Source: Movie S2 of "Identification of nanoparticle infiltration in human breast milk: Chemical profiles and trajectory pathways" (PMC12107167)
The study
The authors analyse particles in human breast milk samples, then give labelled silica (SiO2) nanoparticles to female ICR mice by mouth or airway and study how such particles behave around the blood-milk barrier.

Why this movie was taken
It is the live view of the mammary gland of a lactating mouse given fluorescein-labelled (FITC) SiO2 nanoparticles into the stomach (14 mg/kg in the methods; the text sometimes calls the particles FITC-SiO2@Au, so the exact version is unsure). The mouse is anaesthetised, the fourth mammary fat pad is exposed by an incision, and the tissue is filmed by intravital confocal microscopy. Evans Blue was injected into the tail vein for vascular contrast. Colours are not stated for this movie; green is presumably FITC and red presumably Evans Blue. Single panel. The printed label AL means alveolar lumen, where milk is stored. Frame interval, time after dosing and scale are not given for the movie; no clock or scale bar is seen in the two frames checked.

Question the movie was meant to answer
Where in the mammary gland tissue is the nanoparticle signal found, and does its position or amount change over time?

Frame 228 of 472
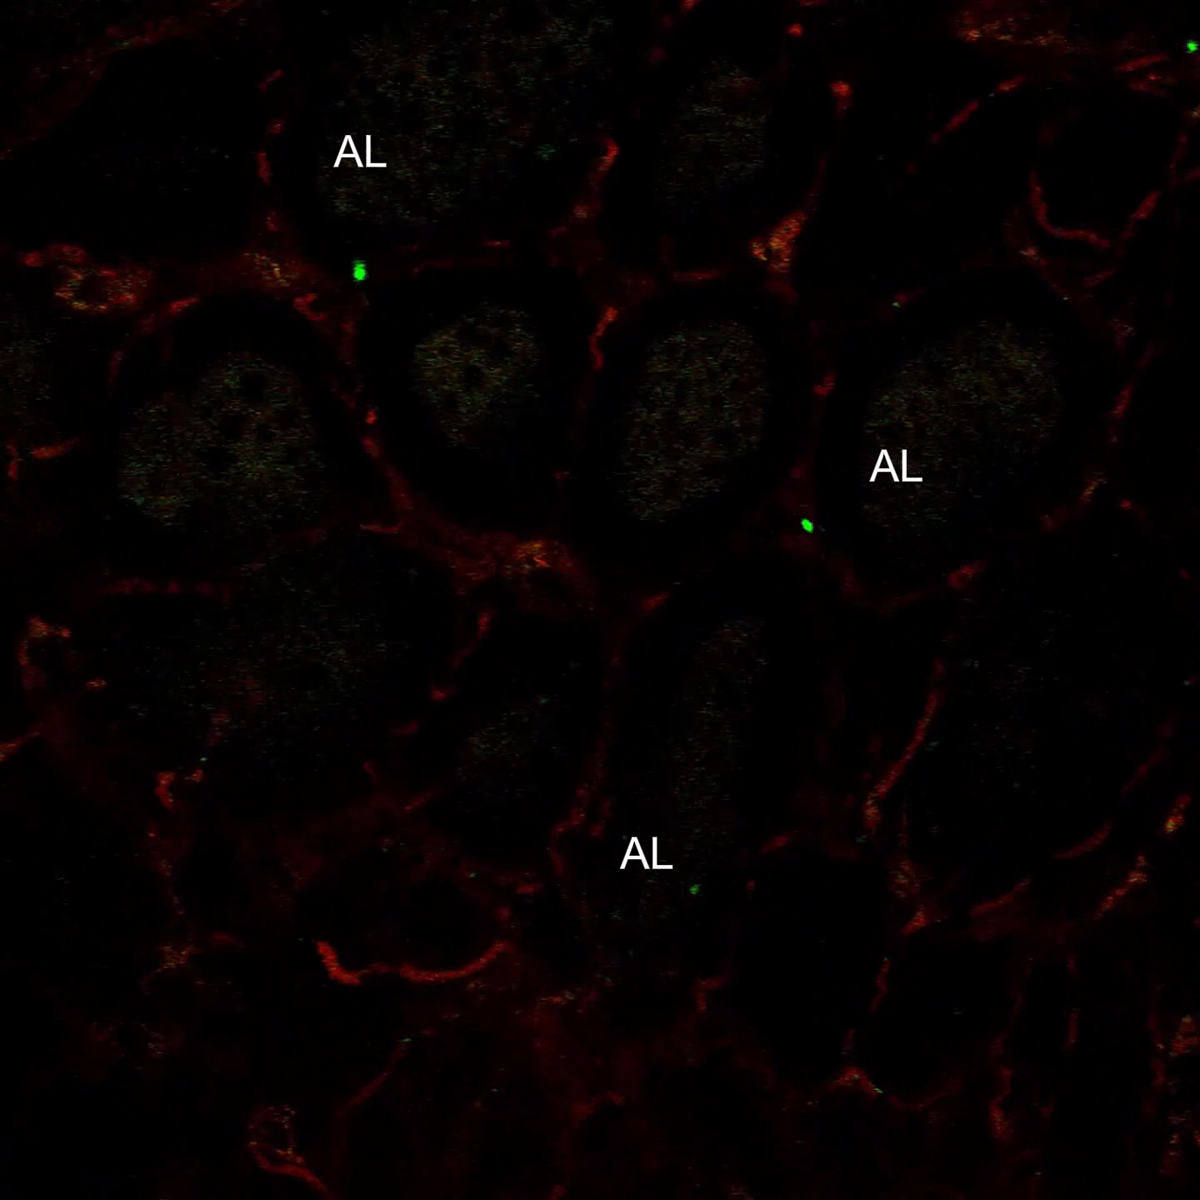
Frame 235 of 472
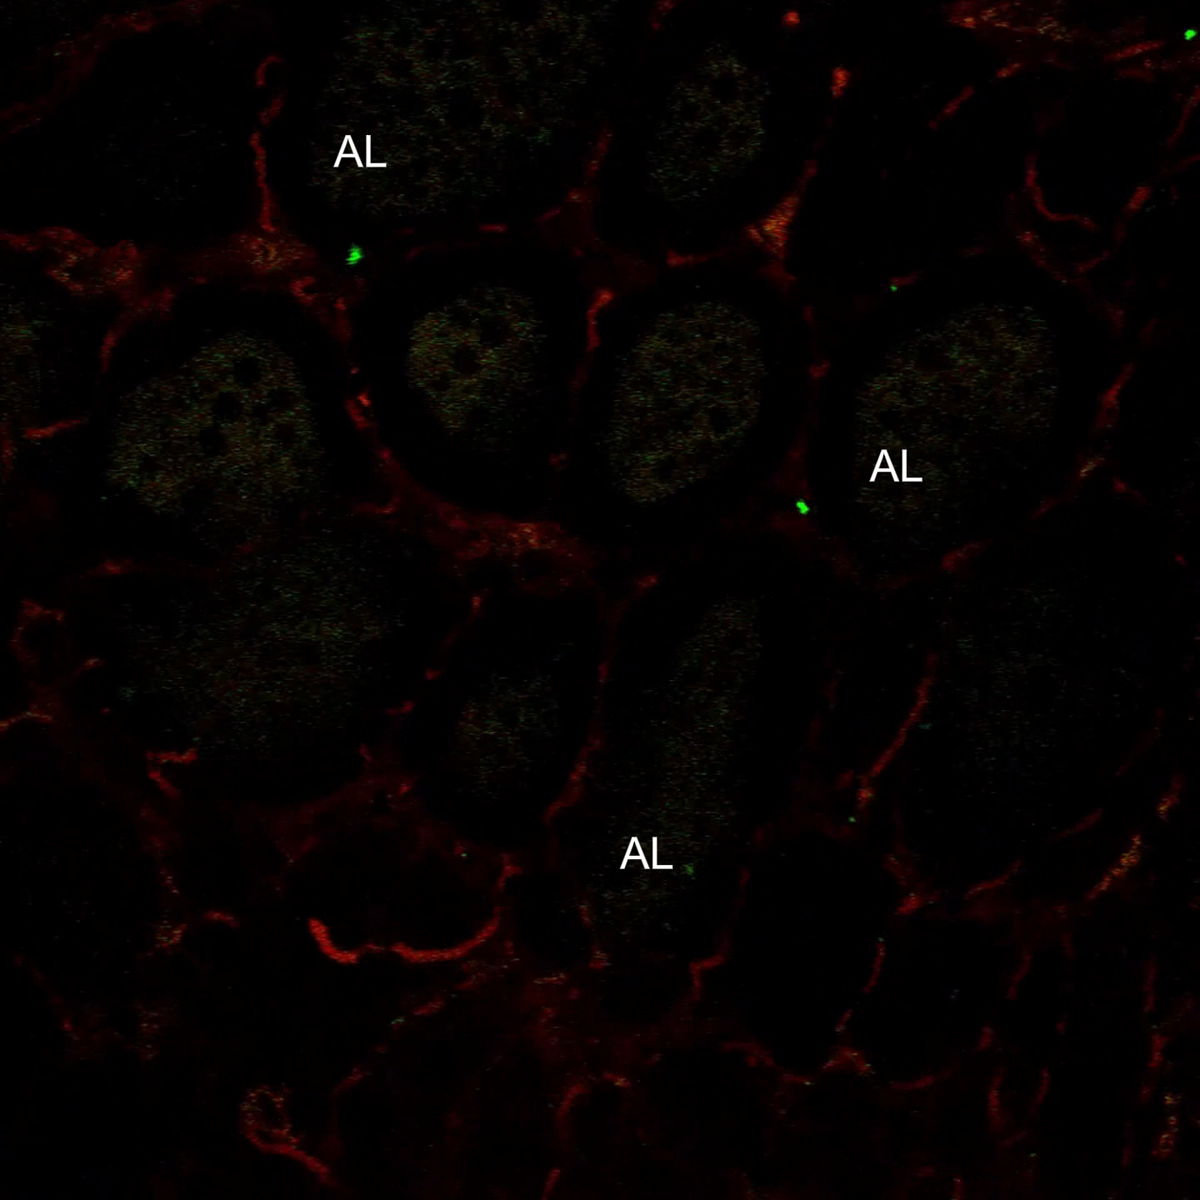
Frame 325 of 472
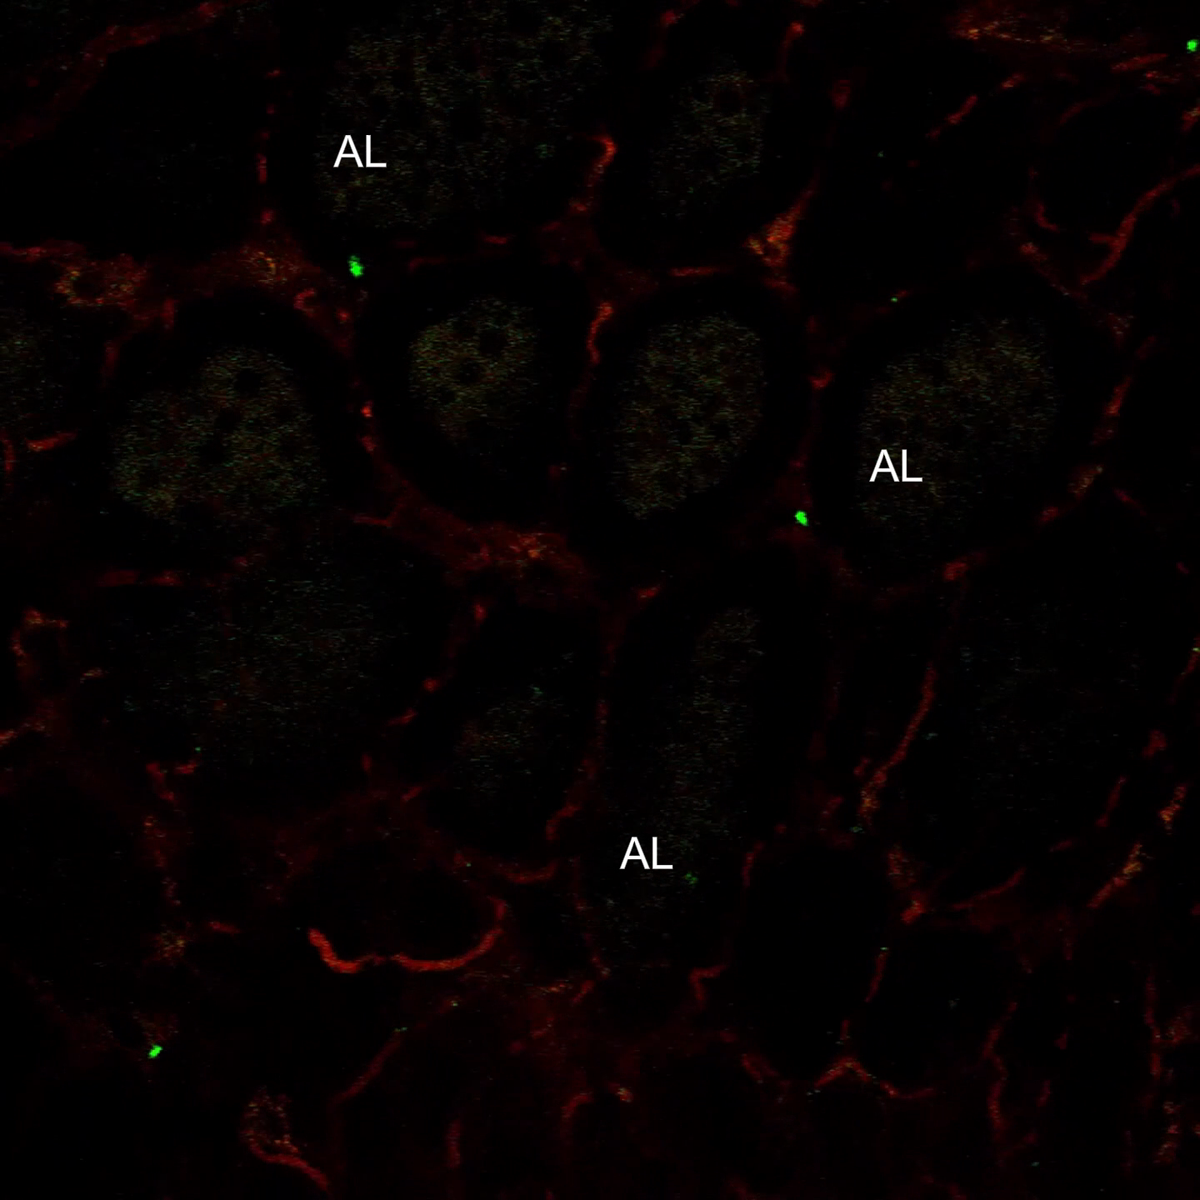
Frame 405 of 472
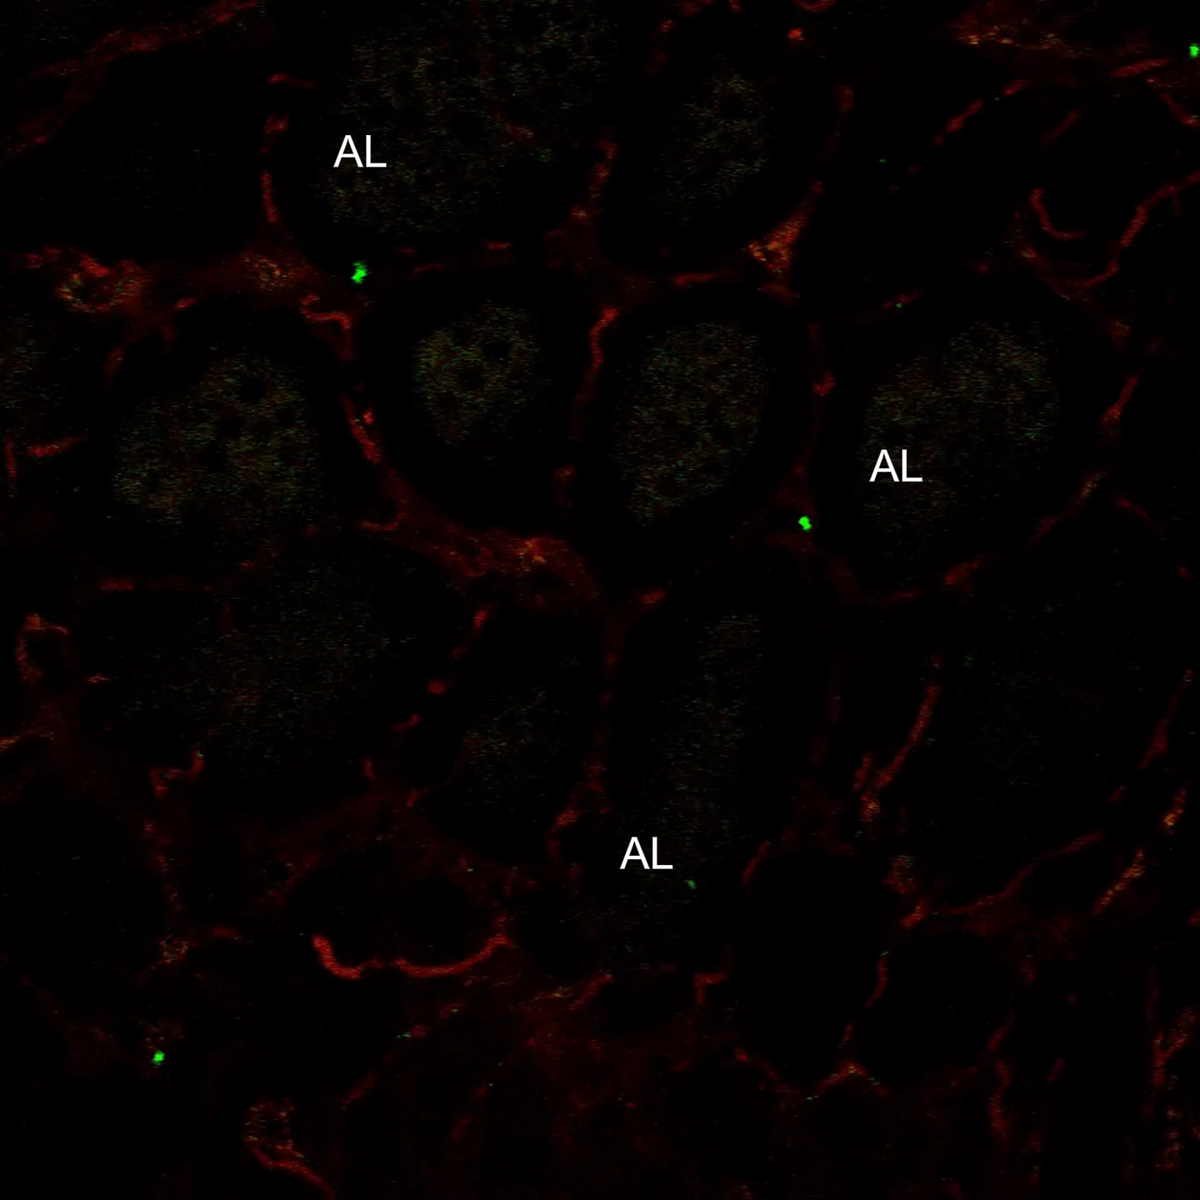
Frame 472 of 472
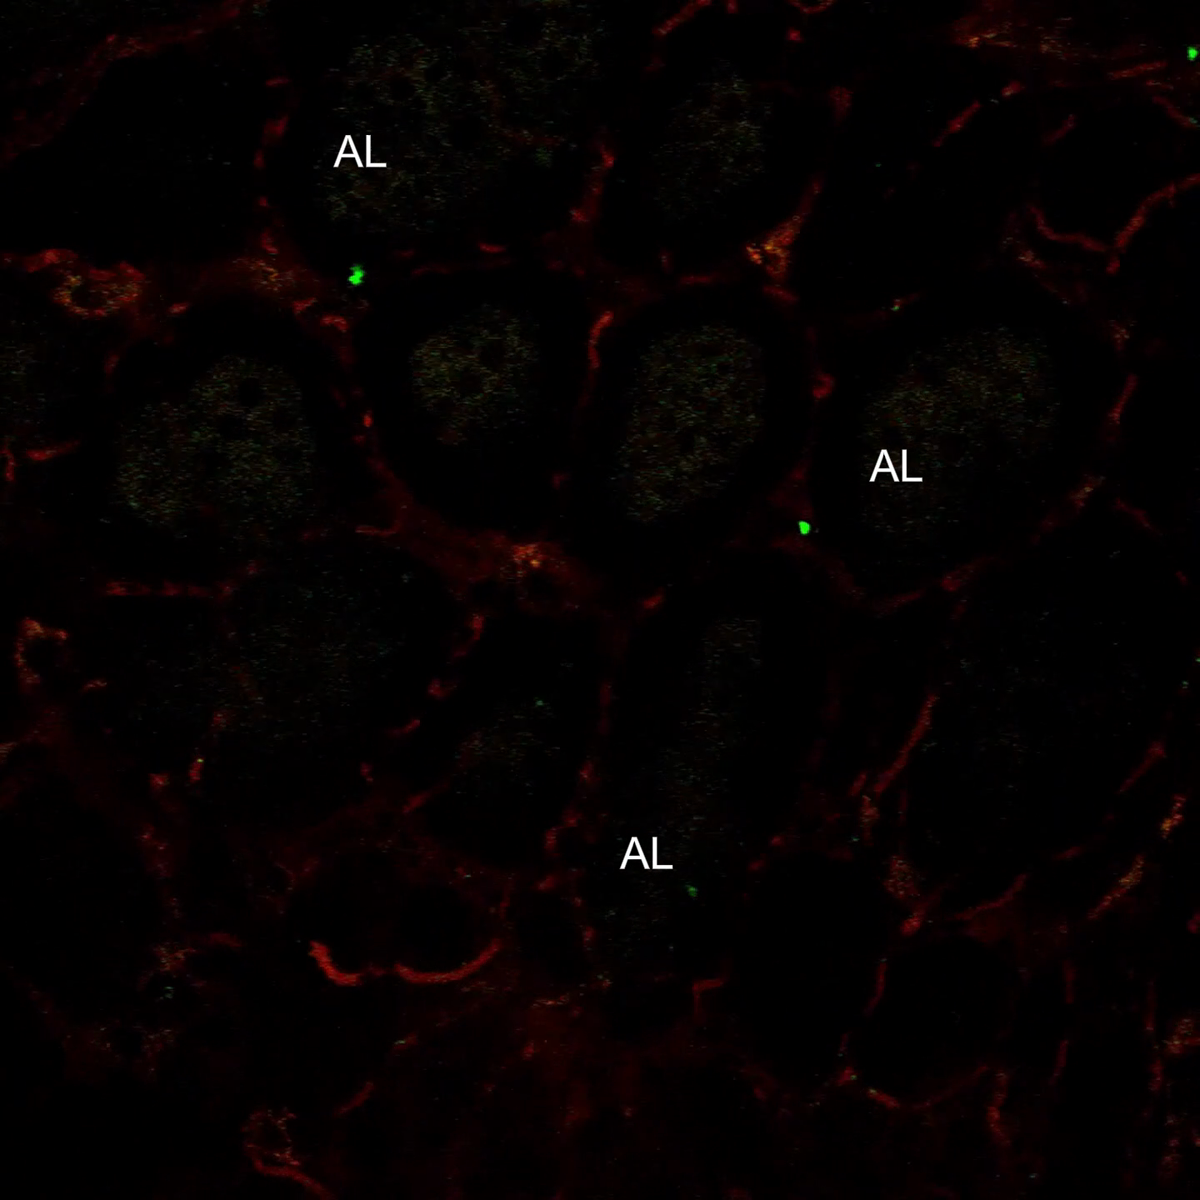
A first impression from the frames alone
A large FITC body arrives, parks beside a stromal patch for about 180 frames, then splits and leaves. Seen: the site is empty in frame 256. A bright body is present in 270 and lies in nearly the same tissue place in 283, 297, 325, 377, 405, 431 and 458. It is no longer bright there in 472. Frame-by-frame notes record a curved entry path at 257-279 and a split with departure from 463. Inference: particle retention in this gland can be temporary and can end by division of the deposit. That would fit a cell that stops and then leaves part of its cargo, or a loose aggregate that snags and breaks in a small conduit. The background mentions neither stop-and-go delivery nor fragmentation. The two older marginal clusters stay fixed throughout, so temporary and long-held deposits coexist.

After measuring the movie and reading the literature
Two particles share a route, stop, then leave
At one spot in one living mouse mammary gland, a bright nanoparticle-positive body arrived along a curved route and stopped, a much fainter one came up the same route about 90 frames later, a small lobe then appeared on the parked body, and at the end a large and a small piece moved off, so the apparent break-up may be two arrivals coming apart.

What could not be tested comes first: there is no clock, depth stack, cell or vessel label, or undosed movie, and the event was counted once, at one site.

Milk-making alveoli are wrapped by capillaries, and the paper proposes that swallowed silica reaches milk from them, partly on immune cells. The first reader saw a green body enter the septal tissue, stop for about 180 frames, split and leave.

Arrival, stop and departure are real. The site is empty in frames 1-256. With breathing removed, the body follows a curved path, slows and stops by 279, staying within about 1 px. From 462 a large piece leaves; a small one, followed in only four distinct images, moves after it. In 470-472 the site is empty although the tissue plane matches earlier frames and two fixed clusters keep their brightness. The last dimming may be exit from focus, so the destination is unknown.

The split may have another origin. At 349-351 a small object enters, and on-path spots at 356, 359 and 360 lead towards the parked body. Only 1 of 142 background images has any on-path spot, and 349-350 rank first among 141 starts when the first track is replayed. A lower lobe is present in 0 of 57 images before 349 and 62 of 78 from 373, with the change at 363, while the fixed clusters do not brighten. The small piece leaves from that side. I infer that two arrivals came apart, at about 70%.

Some measurements disagree. The second object is lost in several images and contact is not seen. The small piece carries up to twice its signal. Whole-body brightness rises in one breathing phase by more than the second object could supply, and not beyond scatter in the other. Fragmentation of one body therefore stays at about 25%.

Two objects on one bend suggest a passage, capillary or lymph channel, but red dye does not outline one. A dot beside a dark cell-sized gap in Movie S1 weakly favours carriage on a cell; the mechanism is untested.

The paper's mouse figures and supplement text show positions at set times and amounts in milk, not this sequence. The nearest opened work has leukocytes carrying particles into milk and particle clusters and neutrophils stopping in lung microvessels. What is left as new is one followed case of stop, second arrival and release in lactating mammary tissue. Frames 279-462 hold 162 distinct images, so frame counts are not times.

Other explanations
(1) One body changes shape and fragments, as first read (about 25%). For: the small piece and the whole-body rise are larger than the second object. Against: 0 of 57 images show the lobe before the second object, 62 of 78 after. (2) Focus or breathing artefact (under 5%). For: brightness changes about 1.5-fold with breathing. Against: travel in tissue coordinates, fixed clusters normal, site empty in a matched plane. The last dimming from 469 may be exit from focus. (3) A crawling leukocyte that sheds part of its cargo, overlapping rival 1. For: dot beside a dark gap in Movie S1. Against: a second object on the same bend at a similar pace, reaching (170,1079) 9 distinct images after 350, where the first passed (175,1078) 9 distinct images after 258; no cell label, so not excluded. (4) Fluorescent debris or autofluorescent cells instead of dosed particles: cannot be tested, no undosed movie. (5) Splicing: pace changes near 217 (45 distinct images in 1-216, 225 in 217-472); the registered track shows no jump in 257-468.

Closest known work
Nearest opened: PMC9475556 (passages): mammary macrophages and neutrophils take up injected iron oxide particles and carry them into milk. Same: gland, lactation, cell carriage. Different: no live stop-and-release seen in the passages. PMC11615809 (passages): live lung imaging, immobile quantum-dot clusters and neutrophil arrest and crawling in microvessels. Same: particles stopping in small vessels. Different: lung, injected; no successive arrival or release of one deposit in the passages. PMC10674452 (passages): particle-loaded neutrophils and monocytes, clusters on tumour vessel walls. PMC6768543 (passages): silica agglomerates leave the lung alveolar wall, half within 30 min. PMC12107167 (source, opened): location and immune association only. PMC4388820, PMC4192594, PMC8230032: search abstracts only. Left as new: one followed case, in lactating mammary tissue, of stop, second arrival on the same route and departure.

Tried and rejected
Breathing or depth as cause: rejected. Gain drift as cause of the lobe: fixed clusters flat. Path offset controls: -40, +25, +40 px near zero, but -25 px overlaps the parked body and scored 7.0 at 374, so it is uninformative. First faint-spot search, high threshold, found only 349-352. Red along the entry path before entry: 2.7 on it, 1.1-3.3 around it, no narrow peak; vessel not shown. Matching fragment to second object by amount: came out unequal. Bulk flow in Movie S1: mostly zero shifts, unused. A moving dot at frames 46-101 elsewhere: too few distinct images, unused.

